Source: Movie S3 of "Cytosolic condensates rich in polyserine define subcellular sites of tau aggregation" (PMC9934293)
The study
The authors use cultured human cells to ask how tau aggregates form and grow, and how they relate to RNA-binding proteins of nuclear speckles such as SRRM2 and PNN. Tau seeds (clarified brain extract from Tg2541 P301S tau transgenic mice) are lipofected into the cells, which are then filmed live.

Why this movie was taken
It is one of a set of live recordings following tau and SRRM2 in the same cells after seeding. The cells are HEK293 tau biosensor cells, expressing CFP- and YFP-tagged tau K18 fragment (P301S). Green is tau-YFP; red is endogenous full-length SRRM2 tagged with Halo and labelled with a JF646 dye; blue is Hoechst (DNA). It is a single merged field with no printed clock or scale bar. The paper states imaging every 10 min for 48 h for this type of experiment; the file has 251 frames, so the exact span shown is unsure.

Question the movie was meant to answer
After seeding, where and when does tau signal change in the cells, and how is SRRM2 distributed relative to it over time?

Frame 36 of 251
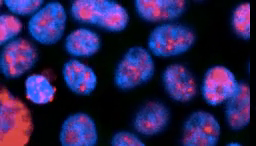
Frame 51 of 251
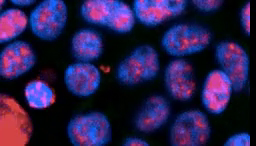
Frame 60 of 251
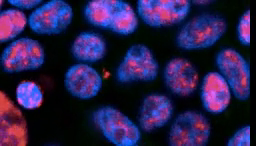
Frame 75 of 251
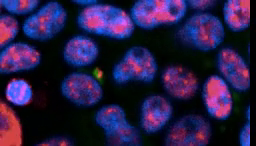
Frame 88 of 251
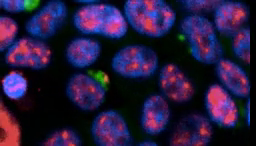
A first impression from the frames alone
The first tau inclusion arises next to an SRRM2 body that was already outside the nucleus. Frames: an SRRM2-channel body without detectable tau is present at 43-51. Weak tau-YFP gathers at its edge by 60-65 and is a clear inclusion by 75-88. The SRRM2 body does not grow in step and no division precedes it. Established: SRRM2 can form cytoplasmic assemblies. Inference: such an assembly is the site where the seed first converts tau, so SRRM2 here comes before tau and is not recruited by it. This is one event, and the body may simply have moved into focus.

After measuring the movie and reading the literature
Tau clump starts beside existing SRRM2 body
In one cell of this movie a small blob of the nuclear protein SRRM2 is already visible outside the nucleus about 17 frames (about 3 hours if frames are 10 min apart) before a tau clump begins at its edge, which is exactly what the authors made the movie to show.

What could not be tested comes first. Seed is unlabelled, there is no z-stack, and no dye-only, lysosome or SRRM2-depleted control exists for this movie. Cause is therefore untested. One test that did run goes against generality: of three inclusions that can be followed in this field, only one began at a visible SRRM2 body, and one of the other two is partly cut by the frame edge.

For that one cell the reader's observation is right. A small irregular SRRM2-Halo body appears beside an interphase nucleus at frames 38-40, slightly earlier than the reader noted. Unmixed green near it is flat until frame 52, first passes baseline plus three standard deviations at 55, and climbs to 84% of the saturated reference by 88. The earliest clear tau lies at the nucleus-facing edge of the body and enters it only later. The SRRM2 body shrinks slightly and then holds steady, so it is not being gathered by growing tau. No division is seen between frame 1 and its appearance. Two weaknesses remain: the pre-onset green is slightly above most random discs, and the body dims by about half at 48-50, perhaps from focus. Few random perinuclear points, 2.1-2.2%, fall within 4 px of the body, but the event was selected for display, so this is no significance test.

The same order is seen in three of three other movies that could test it: PNN bodies in S6, mitotic SRRM2 bodies in S4, and a 42-serine focus in S12. All are authors' chosen examples. Movie S5 shows inclusions with no visible body first. A red body in the neighbouring cell gathers no tau in frames 1-25, though no tau is visible anywhere then.

The interpretation is partly supported. Precedence of visible signal is seen; conversion of tau at the body, and any causal part for SRRM2, are inferred. Tau below detection or out of plane could have come first, and a dye deposit or lysosome is not excluded by these pixels.

The source paper reports all of this. Fig. 4B is this very cell with the speckle arrowed before tau. Fig. 4E counts 41.2% of 51 SRRM2-containing aggregates as starting this way. SI Fig. S3 repeats it with PNN and Fig. 5 with polyserine foci. A later paper shows labelled seed inside such bodies before growth. What remains new is a measured lag and one small within-field count. The finding is real and already published from the same frames.

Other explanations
1. The body moved into focus at 38-40, and out-of-plane or sub-threshold tau was there first. Tau first: about 15%. Moving into focus alone: about 50%, and it does not change the order seen. Against tau first: some 17 frames with the body in view (dimmed at 48-50) and no clear green, then a smooth rise in contact with it. For: projection unknown, no z-stack, body dims once, pre-onset green slightly above random discs; in SM12 the focus also leaves view before tau.
2. Lysosome, dye deposit or debris. About 10%. For: irregular and changes shape, unlike the round speckle in SM02; other red dead material and a dying cell nearby. Against: labelled a speckle in Fig. 4B; similar bodies co-stain for SRRM2 and PNN in fixed cells (Fig. 4A). No dye-only or lysosome control found in the text searched.
3. Remnant of a mitosis before filming. About 10%. No division in 1-45; earlier history unseen.
4. Chance neighbour. About 10%. Random points rarely fall so near (2.1-2.2% of the perinuclear shell), but the event was selected for display and only 1 of 3 inclusions here shows it. I found no randomised-position test in the paper.
5. Colour bleed or compression as the source of the green. Under 3%: green is offset and rises while red does not.
(Rivals overlap and need not sum to one.)

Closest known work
Nearest: PMC9934293 (source, opened): same cell, same claim, shown and counted. Left as new: only the frame-by-frame onset and lag and the 1 of 3 count in this field.
PMC12926022 (opened in part, JBC 2025, follow-up work): fluorescent tau seeds localise in SRRM2 and PNN speckles and MIGs, then aggregates grow there; this tests the reader's inference directly. Differs in using labelled seeds made in vitro.
PMC8243890 (opened in part): SRRM2 mislocalises to neuronal cytoplasm and colocalises with tau in AD brain, with cytoplasmic mislocalisation also in PS19 mice; fixed tissue, so no time order.
PMC13524881, PMC12934672, PMC8437436 (abstract openings only): oxidised tau and cytoplasmic speckles; nuclear tau aggregates in speckles after cytoplasmic ones; abscission bodies derived from MIGs.

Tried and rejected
Raw green channel as tau measure: rejected, since red and Hoechst display colours carry green; unmixed instead.
Automatic list of cytoplasmic red bodies: not used after frame 65, as the mask picks up dim nuclei and edges.
Red 65.5 at frame 90 near the top-right spot: a tracking jump of 11 px.
Top-left inclusion (from about 79-84): red near it is 2-4 at 84-88, later isolated values of 22-59 are most likely nuclear spill or edge, and it touches the frame edge, so its birth is only partly in view.
Faint green flecks at right, frames 73-83: too weak to count as inclusions at my threshold.
Frame 55 shell chance value: two nuclei merged.
Figure time stamps as a clock. First script failed on import.

